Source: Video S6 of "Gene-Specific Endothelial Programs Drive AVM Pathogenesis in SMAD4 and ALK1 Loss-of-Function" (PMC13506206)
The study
The authors knock down SMAD4 or ALK1, BMP pathway genes mutated in hereditary hemorrhagic telangiectasia, in human umbilical vein endothelial cells (HUVECs), expose them to laminar flow, and examine their responses; they also study mouse retinas.

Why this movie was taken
Patients' vessels are thought to contain mutant and normal cells side by side. Control-siRNA cells (CellTracker Green, green) were mixed 1:1 with siRNA-treated cells (CellTracker Red, shown magenta): probably siALK1, though siSMAD4 or control siRNA cannot be excluded. Imaging began 48 h after siRNA treatment, under low shear stress (0.6 Pa). Single field of 3×3 tiles, one frame every 7.5 min, 500 frames; clock 00:00 to 62:23 hours. Neither flow direction nor a scale bar is marked in the frames.

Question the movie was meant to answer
How do the two populations move under flow when mixed, and does the siRNA-treated population affect its control neighbours?

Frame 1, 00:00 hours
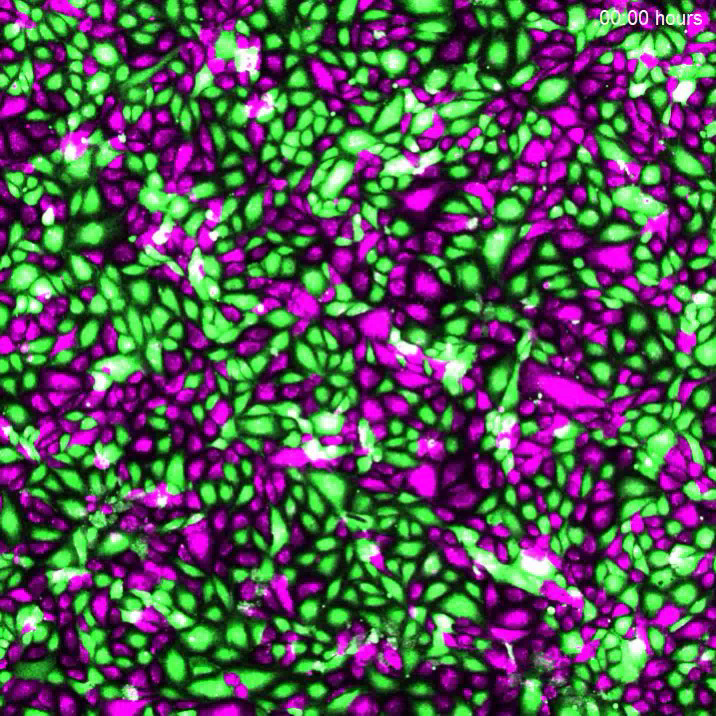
The system is a confluent endothelial monolayer, the cell layer that lines vessels and senses blood flow. HUVECs read shear stress through junctional complexes (PECAM-1, VE-cadherin, VEGFRs) and other sensors, then remodel actin, adhesions and polarity; in other work, flow typically makes them elongate, align and migrate directionally, often upstream. BMP9/10 signalling through ALK1 and SMAD4 tunes these responses and restrains proliferation. Because neighbours are mechanically coupled by cadherin junctions, a mutant cell could drag, obstruct or sort away from normal ones. The mosaic tests this: control cells carry CellTracker Green, and siRNA-treated cells, probably ALK1-depleted, carry CellTracker Red. These dyes mark origin, not pathway activity, and dilute with each division.

At the start, the layer has not visibly adopted a flow-aligned state. Most cells are compact, cobblestone or short spindles, with long axes pointing in many directions. The dye fills thick cell bodies, so the dark seams are probably thin, overlapping cell margins rather than gaps. The populations are finely interspersed, with only small same-type patches, as expected from random seeding. Scattered very bright, apparently double-dyed spots are probably piled-up or rounded cells. They need not be mixed in origin: control cells generally show about a third as much signal in the CellTracker Red channel as in their own, probably spectral overlap, so the brightest can look double-dyed. Both populations include occasional large, spread cells, so size does not obviously separate them yet. Migration cannot be judged from one frame.

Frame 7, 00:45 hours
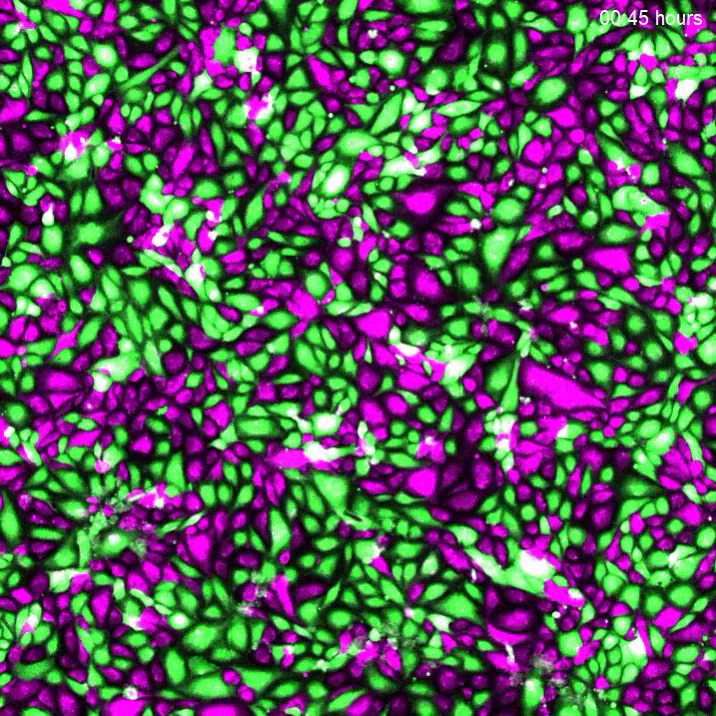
The monolayer is still mostly holding its arrangement: cells of both populations shift by less than about a cell width and reshape slightly, while the large cells and most recognisable neighbours keep their places. This looks like local jostling in a crowded, junction-coupled sheet, where a cell can advance only as its neighbours yield. A large CellTracker Red cell becomes broader and more sharply pointed, probably by redistributing its spread body, though a small focus change could contribute. I see no shared drift, common alignment or sorting by origin.

In other endothelial work, shear triggers calcium and kinase signalling within seconds to minutes, whereas rebuilding actin and adhesions into an aligned, migrating layer takes hours. Those early signals could be active here, but the dyes would not report them. Most very bright clumps also stay put, which suggests attached, piled-up cells rather than loose ones. So far, neither population visibly outpaces or drags the other.

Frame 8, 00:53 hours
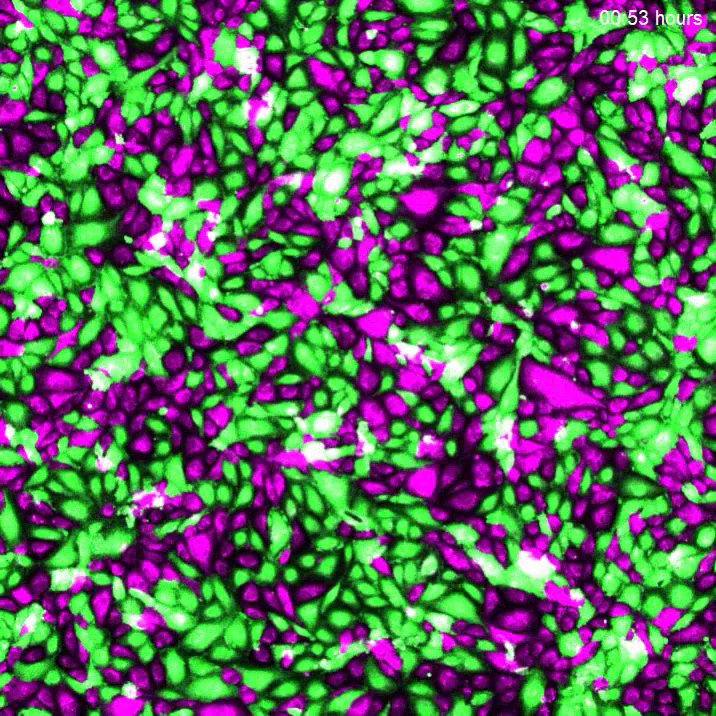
Control cells suddenly look broader within one 7.5-minute step. Their CellTracker Green-filled area jumps from about 37 to 45% of the field, with ragged edges covering seams that were dark, while recognisable neighbours stay in place. This is therefore not migration. In other endothelial work, shear onset can trigger Rac-driven lamellipodia within minutes, so real protrusion is possible. Such synchrony across the field, however, fits a protocol event, such as flow starting, that also changed focus or made thin margins easier to see.

The change is patchy: some control cells remain compact, and CellTracker Red cells mostly keep their outlines and dark seams. That is not good evidence for a weaker response after knockdown. Both sister mosaics, which presumably carry other siRNAs, show a smaller jump at the same clock time, again mainly in CellTracker Green, so the dye or its imaging is at least as likely a cause.

Loose, grainy material also vanishes from several places, while the brighter attached clumps remain. Flow probably began or strengthened here, so my earlier suggestion of shear signalling already under way at 00:45 may have been premature. No alignment or shared drift is visible yet.

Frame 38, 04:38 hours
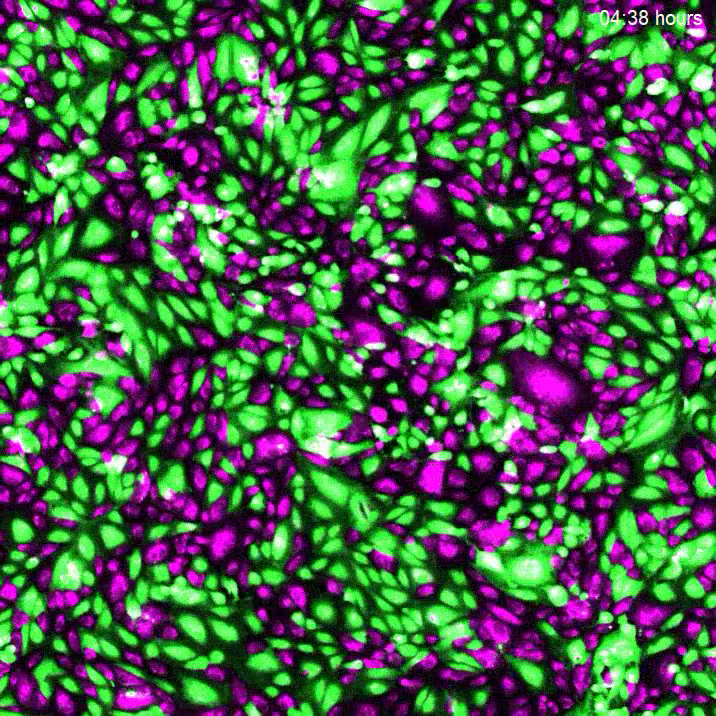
Both populations contract, then partly respread. By 01:30 the broad control-cell sheets of 00:53 have drawn into compact bodies with wide dark seams. CellTracker Red cells also become smaller and rounder, and at 02:08 fine threads, probably retraction fibres, link some control cells. From about 02:45 cell bodies broaden again, and by 04:38 many control cells are spindles in local arcs and streams. In other endothelial work, shear onset triggers early RhoA-driven contraction and rounding, followed by Rac-dependent respreading and elongation; that would fit here, though medium exchange or focus could contribute.

The streams point different ways, so neighbours are probably coordinating locally before any shared flow axis emerges. One upright control cell reshapes into an arching band, while the largest CellTracker Red cell shifts only slightly. Many CellTracker Red cells remain compact, but some elongate too, so a knockdown difference is unproven. The broadening at 00:53 had mostly reversed within 15 minutes, too briefly to count as lasting spreading.

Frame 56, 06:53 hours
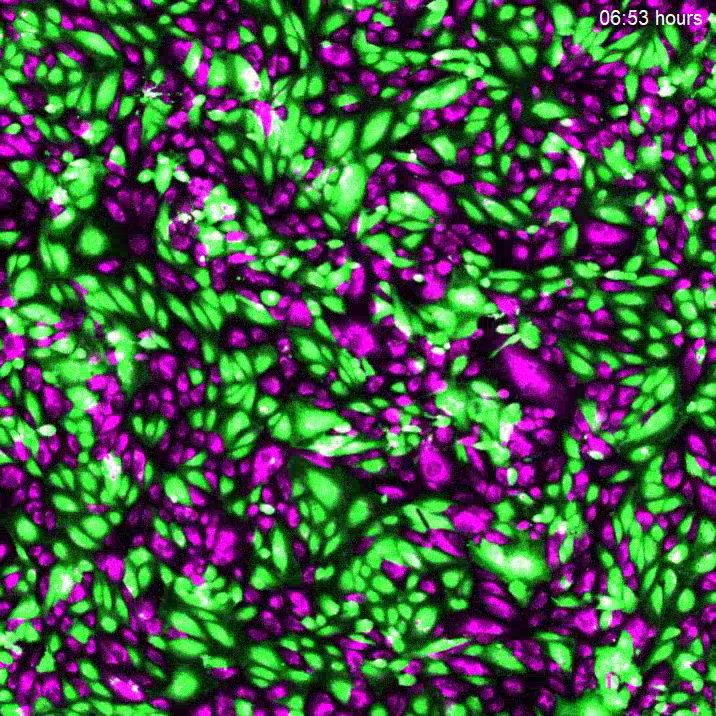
The monolayer is now remodelling under local tension. The control-cell arch beside the largest CellTracker Red cell comes apart: it thins until about 05:20, then by 05:45 its near end has drawn back into a compact cluster, while cells along its top settle into a straighter row. A dark cleft opens behind, and one control cell bordering it keeps a long, pointed process across the space. Actomyosin pulling through cadherin junctions probably outmatched local adhesion here, although the cleft may hold thin, dim lamellae rather than bare substrate.

The largest CellTracker Red cell then leans into this side, becoming longer and shifting by a fraction of its length. It is therefore not immobile, as 04:38 suggested; released crowding could let it advance, but one cell cannot show a knockdown effect.

Elsewhere, spindles of both origins keep their local streams, with modest neighbour exchange. No field-wide axis, shared drift or sorting has emerged, so coordination still appears local.

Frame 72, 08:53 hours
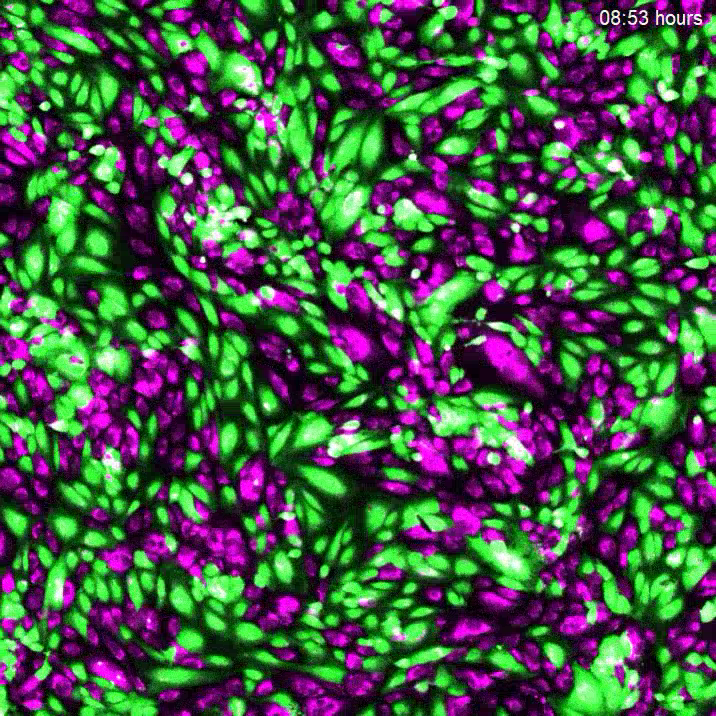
The monolayer is turning local alignment into longer multicellular streams. Beside a piled-up mixed cluster, control cells that formed a short arc lengthen and link end to end with the spindles below, so that by about 08:15 a nearly continuous file curves around the cluster. CellTracker Red cells just outside it elongate in parallel, so the stream includes both origins. The cluster and a large round control cell nearby largely keep their places, suggesting that mobile cells are reorganising around more anchored ones. Contact guidance and tension passed through VE-cadherin junctions probably spread the shared orientation, with shear perhaps biasing it.

The largest CellTracker Red cell creeps further toward the cleft and stays elongated, while control cells at the border thin into fine processes, consistent with continued pulling there.

Streams elsewhere still differ by tens of degrees, but a weak common lean is emerging: the orientational order of control cells (0 random, 1 parallel) has risen from 0.07 at the start to about 0.3, without a shared direction of travel. Many CellTracker Red cells remain compact, but their joining this stream argues against a complete failure to elongate.

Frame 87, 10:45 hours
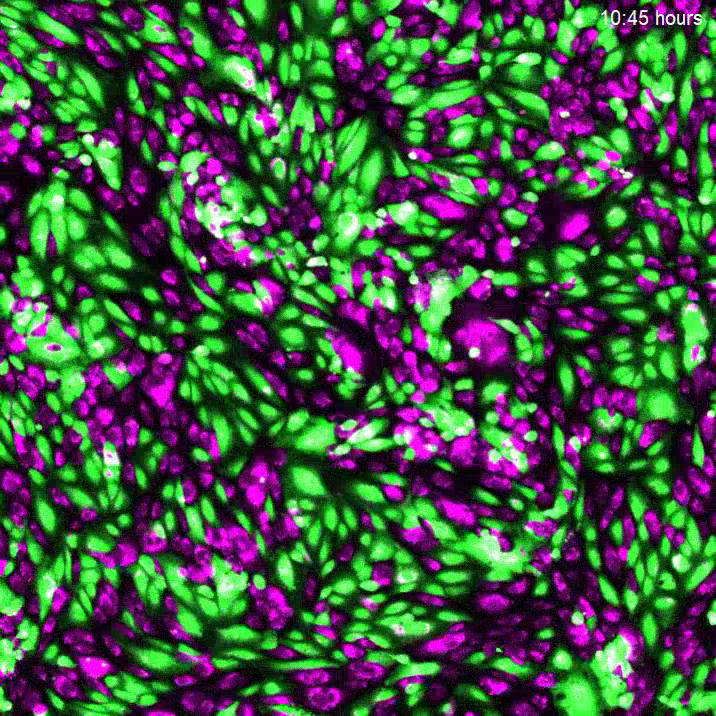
The monolayer is trading stable shapes for repeated cycles of elongation, retraction and repacking. The largest CellTracker Red cell keeps its long, tapered form until about 09:30, then loses its tail and becomes rounder by about 10:08, with its body now nearer the cleft. This order suggests a migration step: the front gains adhesion, then actomyosin pulls in the rear. Its earlier elongation was therefore probably transient polarity rather than lasting flow alignment. The small bright body on it is a neighbour: a slender cell at its edge at 08:53 moves over it, shortens and rounds by 10:45, probably losing its hold.

Below and to the left, control spindles that stood nearly parallel gradually tilt into an oblique stream converging near a large control cell. That cell stays in place but becomes shorter and broader, while smaller control cells pack together below it. Junctional tension and crowding probably guide these local turns.

The mixed clusters largely persist, and streams still differ in direction despite their weak oblique lean. No shared heading or sorting by origin is evident, so a knockdown-specific effect remains unproven.

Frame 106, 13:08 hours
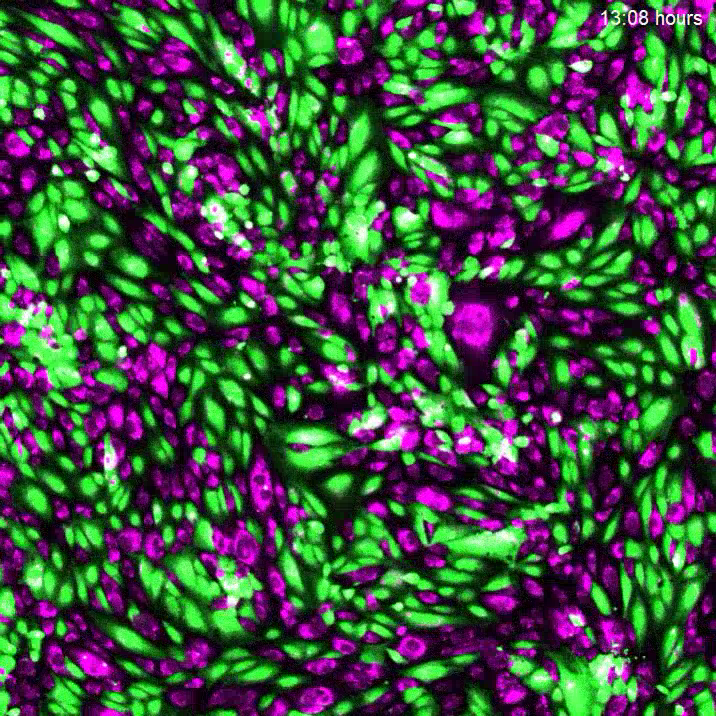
The monolayer continues to rearrange locally, with cells of both origins sharing shape changes. A small CellTracker Red cell appears to work its way between two large control cells, reaching their boundary by about 12:00. Those control cells then draw together and elongate side by side, leaving it as a thin sliver by 13:08. Neighbour compression and cadherin-mediated pulling could both contribute, though it may lie above or below them. A gap opens behind the lower one as it moves up, and a control cell there has a dim, wide skirt, so thin lamella probably covers part of it.

Nearby, a broad CellTracker Red cell narrows into a long spindle, again showing that this population can polarise. By contrast, the largest CellTracker Red cell stays rounded, loses the small bright body and moves slightly. Faint dye surrounds it, so part of what I called a cleft may be its own flattened margin.

Streams still curve, but long axes across most of the field now lean to the same oblique side. This shared lean brings no shared heading: cells move almost equally in all directions, and the two populations remain as mixed as chance would give.

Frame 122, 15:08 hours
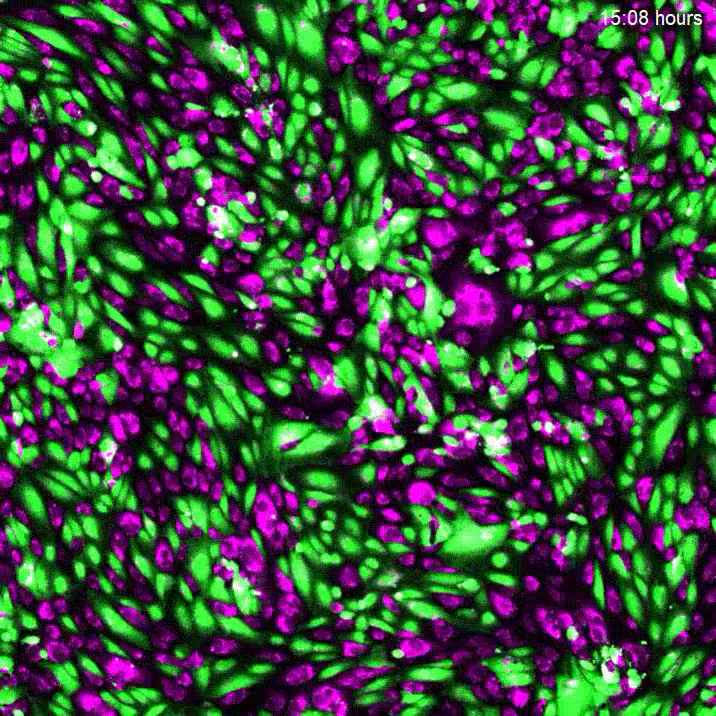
The monolayer is relieving local tension by spreading in some places and contracting in others. The largest CellTracker Red cell shifts a fraction of its width away from the cleft below it, and its dense body grows broader and more diffuse. The dim dye around it becomes more obvious, supporting my 13:08 suspicion that much of the "cleft" is its own thin margin. This cell has probably gone from rounding to Rac-driven respreading, though focus could exaggerate the halo.

The control-cell row along its top breaks: one part condenses into a ragged clump by about 14:08, while cells farther along narrow into parallel, oblique spindles by 15:08. Loss of junctional linkage at the break, with actomyosin pulling on either side, would fit. Below the paired control cells, neighbours of both origins largely fill the earlier gap, so local openings can be resealed.

Streams still point differently across the field, with no clear sorting or knockdown-specific behaviour.

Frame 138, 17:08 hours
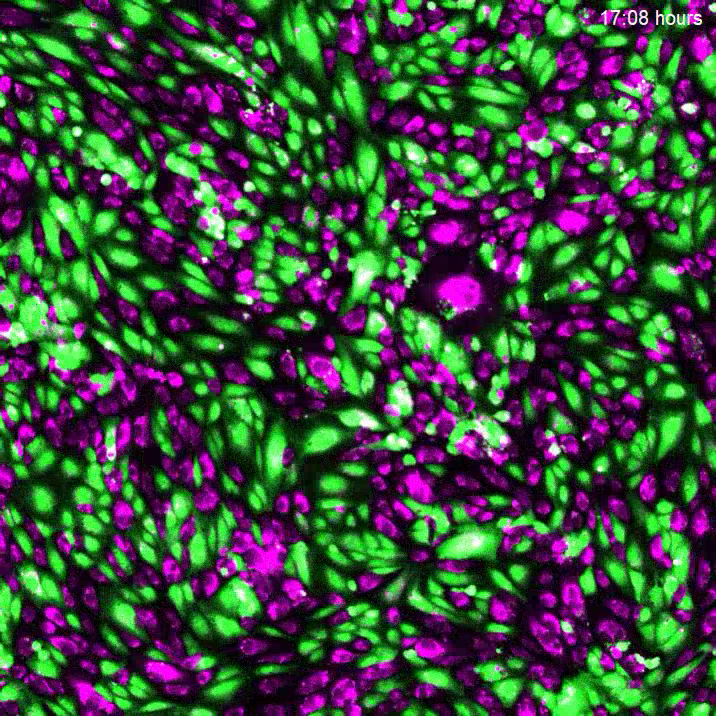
The monolayer is breaking one local partnership while another group of cells comes under a shared pull. The two control cells flanking the thin CellTracker Red cell separate from about 15:45: one turns upright alongside its neighbours, the other tilts obliquely. The CellTracker Red cell persists beside the upright one, so the earlier squeeze neither eliminated it nor locked the pair together. Junction turnover under opposing pulls would explain this exchange.

Nearby, another large control cell draws out a tapered tail by about 16:30, which suggests renewed polarity. Beside the large control cell farther down, spindles of both origins now converge around a dark centre, probably a tension focus or a thinly spread cell.

The largest CellTracker Red cell re-compacts within its broad, faint halo and shifts slightly away from the lower cells. A small round control cell at its edge breaks into fragments between about 16:45 and 17:08, probably by apoptosis, so the layer is losing some cells as it remodels. The larger cell's 15:08 respreading was transient in the body, although the halo suggests its margin stays spread. A weak oblique lean persists, but no shared heading or sorting is evident.

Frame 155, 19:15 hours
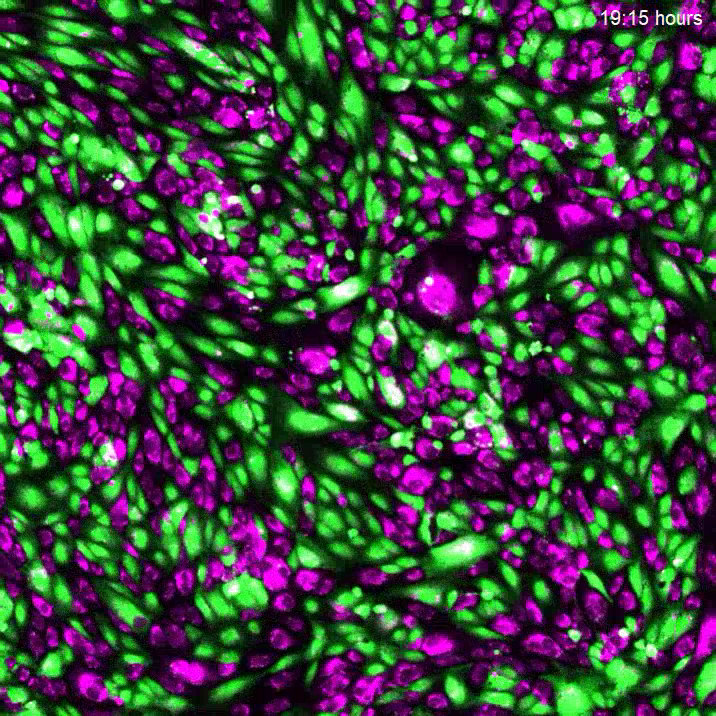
The monolayer is turning a local convergence into parallel streams. The spindles that met around a dark centre beside the large control cell keep that arrangement until about 17:53, then slide out of it. By 18:30 they lie roughly alongside that cell, which stays put and lengthens slightly. The 17:08 tension focus was therefore transient, and junction turnover probably let the pull dissipate.

Left of the largest CellTracker Red cell, an upright control cell tilts and lengthens from about 18:15, joining a curved stream. Contact guidance from that stream probably helps turn it.

The largest CellTracker Red cell moves slightly toward this side, leaving more of its dim halo behind. A second clump beside it fragments by about 17:30, and a small bright body, probably a remnant of these breaking cells, moves onto it by about 18:38. A large CellTracker Red neighbour shifts the opposite way, which argues against one flow-imposed direction for even these two cells. The mixed cluster below loosens, so such clusters are less anchored than they seemed. Sorting by origin is still not apparent.

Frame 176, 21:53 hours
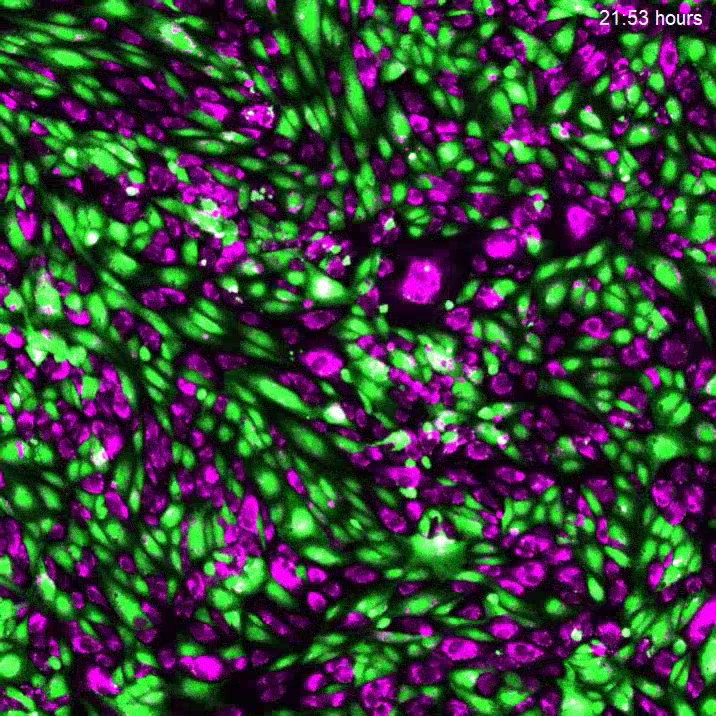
The monolayer is extending local alignment into a broader oblique stream while some large cells lose their polarity. Left of and below the largest CellTracker Red cell, a wedge-shaped control cell tilts from about 20:08, then lengthens by 21:00 alongside the spindles below it. The stream now runs more continuously through this area and includes slender CellTracker Red cells. Contact guidance and junctional tension probably spread the orientation; shear could bias it, but streams elsewhere still run upright or along other diagonals.

At the stream's lower end, a long control cell instead shortens and broadens from about 20:08, gaining a diffuse skirt by 21:53, so rear retraction with margin spreading is likely. Another tapered control cell, left of the largest CellTracker Red cell, also becomes compact. Elongation is therefore reversible in control cells too.

The largest CellTracker Red cell creeps toward that compacting cell within its halo. In the nearby mixed cluster, small CellTracker Red cells become more crowded, but one patch does not establish sorting.

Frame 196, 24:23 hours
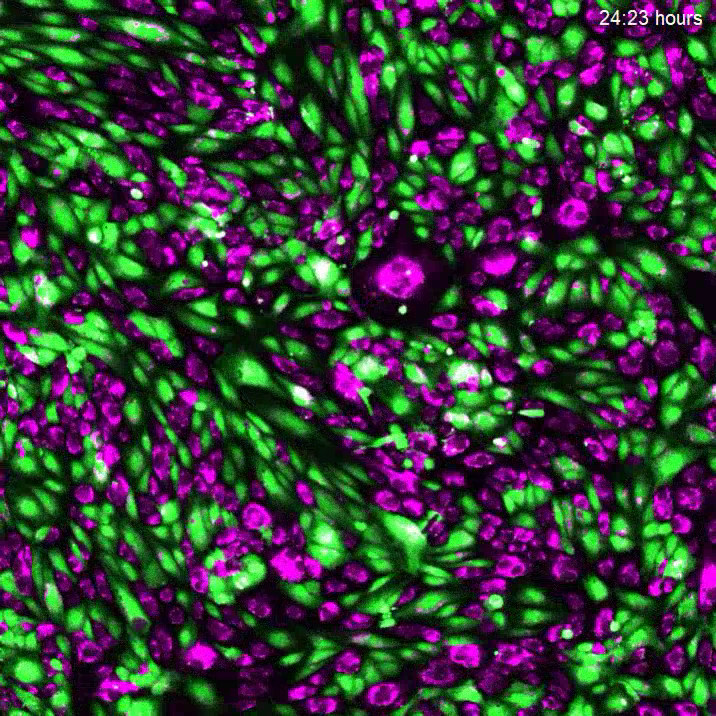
The monolayer is now sliding locally in opposite directions along the oblique stream. At its edge, a control spindle and a bright body carrying both dyes creep up the stream, while a large CellTracker Red cell travels the other way into the mixed cluster. Traction along a shared axis does not fix direction, so cells can pass one another if junctions turn over. This again argues against a single flow-imposed heading.

The control cell with the diffuse skirt at the stream's lower end moves the same way as the spindle and regains a tapered shape, so its loss of polarity at 21:53 was temporary. The creeping spindle, by contrast, shortens and broadens.

In the mixed cluster, the crowded CellTracker Red patch disperses from about 22:45 and control cells curve around its top, weakening any hint of sorting. The largest CellTracker Red cell keeps advancing, its body broadens and its thin margin becomes clearer and rounder. A second large CellTracker Red cell rounds within a dark surround, perhaps spreading similarly.

